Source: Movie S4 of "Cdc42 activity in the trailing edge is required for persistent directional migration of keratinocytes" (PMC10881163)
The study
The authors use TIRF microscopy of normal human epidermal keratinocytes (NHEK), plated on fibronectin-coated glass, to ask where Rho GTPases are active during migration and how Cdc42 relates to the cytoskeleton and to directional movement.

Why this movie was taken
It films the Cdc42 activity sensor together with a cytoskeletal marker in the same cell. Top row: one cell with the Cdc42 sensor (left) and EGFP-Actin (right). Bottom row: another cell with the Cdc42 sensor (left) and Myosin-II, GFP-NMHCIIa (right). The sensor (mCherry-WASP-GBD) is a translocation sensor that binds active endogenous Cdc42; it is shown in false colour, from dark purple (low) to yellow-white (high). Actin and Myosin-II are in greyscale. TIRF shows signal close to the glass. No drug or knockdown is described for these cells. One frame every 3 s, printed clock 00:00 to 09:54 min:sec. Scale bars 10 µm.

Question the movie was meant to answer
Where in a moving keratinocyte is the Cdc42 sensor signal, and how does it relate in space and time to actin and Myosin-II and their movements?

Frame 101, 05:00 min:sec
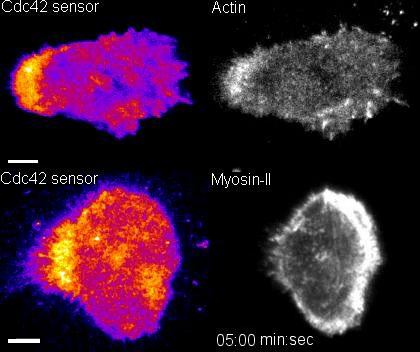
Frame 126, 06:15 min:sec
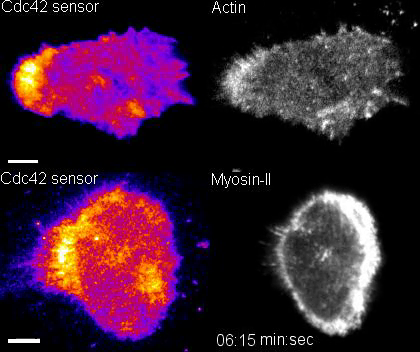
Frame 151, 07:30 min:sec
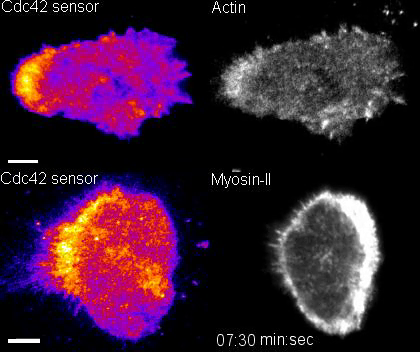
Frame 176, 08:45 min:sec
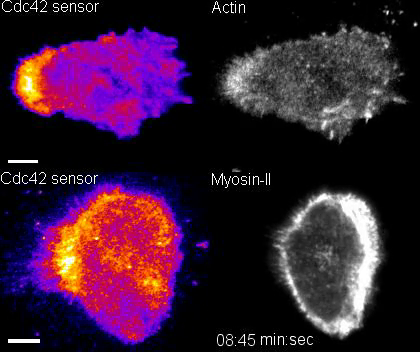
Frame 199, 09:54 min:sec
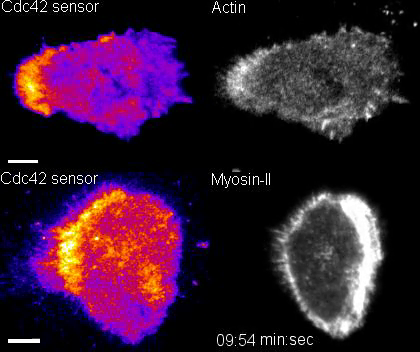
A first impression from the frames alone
The front Myosin-II bundle splits, fuses and splits again, suggesting cyclic laying down of new contractile arcs. Seen: a narrow Myosin-II-poor slit lies inside the bundle at about 04:30-06:30 (frames 91-131). By frames 136-148 the bundle is one solid band. At frames 176-199 it is layered again, with a thick inner part and a looser outer fringe as the edge bulges. The notes describe only the second split, so its loosening may be one phase of a repeat. Known: in other spreading cells, new arcs can assemble near the edge and merge with older ones behind. Inference: the edge may step outward, build an outer bundle, then fuse it to the inner one. Two rounds do not establish a period, and display saturation may hide structure in the solid phase.

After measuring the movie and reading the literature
Myosin strip at cell edge splits, fills in
In one crawling skin cell, a slit poor in the motor protein myosin opened inside the thick myosin strip along the advancing edge and filled in about a minute and a half after its deepest point, and later a dimmer layer appeared mostly further out; this happened once each, so it does not show a repeating cycle.

The moving front of one keratinocyte carries a thick Myosin-II band. The first reader saw it split, fuse and split again, and proposed cyclic laying down of contractile arcs. The claim needs raw unclipped data, a longer film and an adhesion marker; none is available. What the movie contains is one split that opens and closes, followed by one weaker layering.

The split is clear. A slit about 7 µm long opened at about frames 71-81, was deepest at frame 111 (51-66 grey levels below its flanks), and closed by frame 141. It was deep at 4 of 29 rim angles. Interior and lower-rim brightness did not follow, and debris showed no net drift. The sensor panel showed no matching dip, though its alignment was poor.

How it closed is mixed. The floor brightened from 189 to 253, mostly before clipping. The slit walls stayed put at 2 of 4 angles, but at the other 2 the slit narrowed, mainly as its outer wall moved inward. 'Fusion' is therefore neither purely infilling nor clearly two bands moving together. Once all is clipped, a residual slit could be hidden; a faint dip does return at the old radius in one small sector.

The late layering mostly has a different place: its gap lies over 2 µm further out and extends along neighbouring edge. It is shallower and was not seen to close.

Edge movement is associated with layering but does not suffice. The 4 slit sectors were all among the 10 that had advanced at least 2.5 µm, yet 6 of those 10 formed no slit. In the second advance, 4 of 6 faster sectors and 3 of 23 slower ones had a late dip. Neighbouring sectors are not independent. Against a simple new-band-ahead-of-old account, the slit zone was bright before it dimmed and the inner band brightened at the same time. That new myosin was recruited behind a stalled edge, and that the bands are arcs, is inference.

The paper does not describe this. All four figures were opened; its kymograph of the same cell runs outside the slit, with an inset over later frames. No other movie shows Myosin-II; one Cdc42-depleted cell in the actin movie is a loose parallel.

Cyclic arc formation with myosin II is already reported in melanoma cells, and arc fusion during inward flow in osteosarcoma cells. This is one keratinocyte instance of known behaviour, and no evidence for a cycle.

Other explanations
1. Lateral joining of two bands, as in arc fusion (about 20%). For: at 2 of 4 angles the slit narrows, mainly or wholly by its outer wall moving inward. Against: at 2 of 4 the walls are fixed while the floor rises; drift is slow. Half-depth walls near the clipped level are approximate.
2. Saturation hides a persistent slit (about 15% as the main account; about 35% that some dip survives at -60 to -55 degrees). For: 252-254 everywhere in the solid phase; a faint dip returns at the same radius there. Against: at -50 the slit rose from 189 to about 242 before clipping.
3. Local change in membrane-to-glass distance or other optical change (about 10%). Against: the sensor panel at slit radius shows no comparable dip (f111: 126 versus flanks 138 and 127; f91: 123 versus 133 and 121), but panel alignment was weak (correlation 0.37) and the false colour is uncalibrated, so this is only a weak exclusion. Interior, bottom rim and debris exclude global gain and net drift.
4. A true repeating cycle (under 5%): one complete split-and-close event; the second layering is weaker, mostly elsewhere and not seen to close.

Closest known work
Nearest: PMC2910478 (passages opened): in B16F1 cells with myosin II-GFP 'the formation of actin arcs occurred in cycles while the cell moved forward'. Same: myosin II arcs formed behind an advancing edge, repeatedly. Different: melanoma, filopodia-derived arcs, actin imaged together with myosin.
PMC4714978 (passages opened): U2OS transverse arcs fuse laterally during centripetal flow. Same: parallel bands becoming one. Different: closure here has only slow inward drift, with fixed walls at 2 of 4 angles and narrowing at 2 of 4.
PMC3978067 (passages opened): GFP-MLC2 puncta form near the lamellipod-lamellum boundary, coalesce and flow inward.
PMC3396643 (passages opened): myosin II filaments form behind lamellipodia and coalesce during retrograde flow.
PMC3718327 (review, passages opened): transverse arcs.
PMC7109629, PMC11335285 (search abstracts only).
Left as new: only the instance, one human keratinocyte front Myosin-IIA band. My searches returned no keratinocyte example, but cover only titles and abstracts of open papers.

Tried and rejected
My own earlier claim that the flanks stay still while the slit fills: rejected as a general statement, because peaks sat on a clipped plateau and wall tracking shows narrowing at 2 of 4 angles. Edge advance as sufficient cause: rejected, 4 of 10 fast sectors. Net drift and global gain or bleaching: not supported. Same-position reopening: not at -45 to -5 degrees, faint at -60 to -55. Uniqueness of dips: other gaps occur on the rim. Sensor panel as optical control: no matching dip, weak alignment. Fig 2B as a less clipped check: wrong sector, covered by inset. S8 control front: moved too irregularly for fixed lines; the siRNA #5 lines were static. Actin cell in this movie: viewed, not used as a repeat.

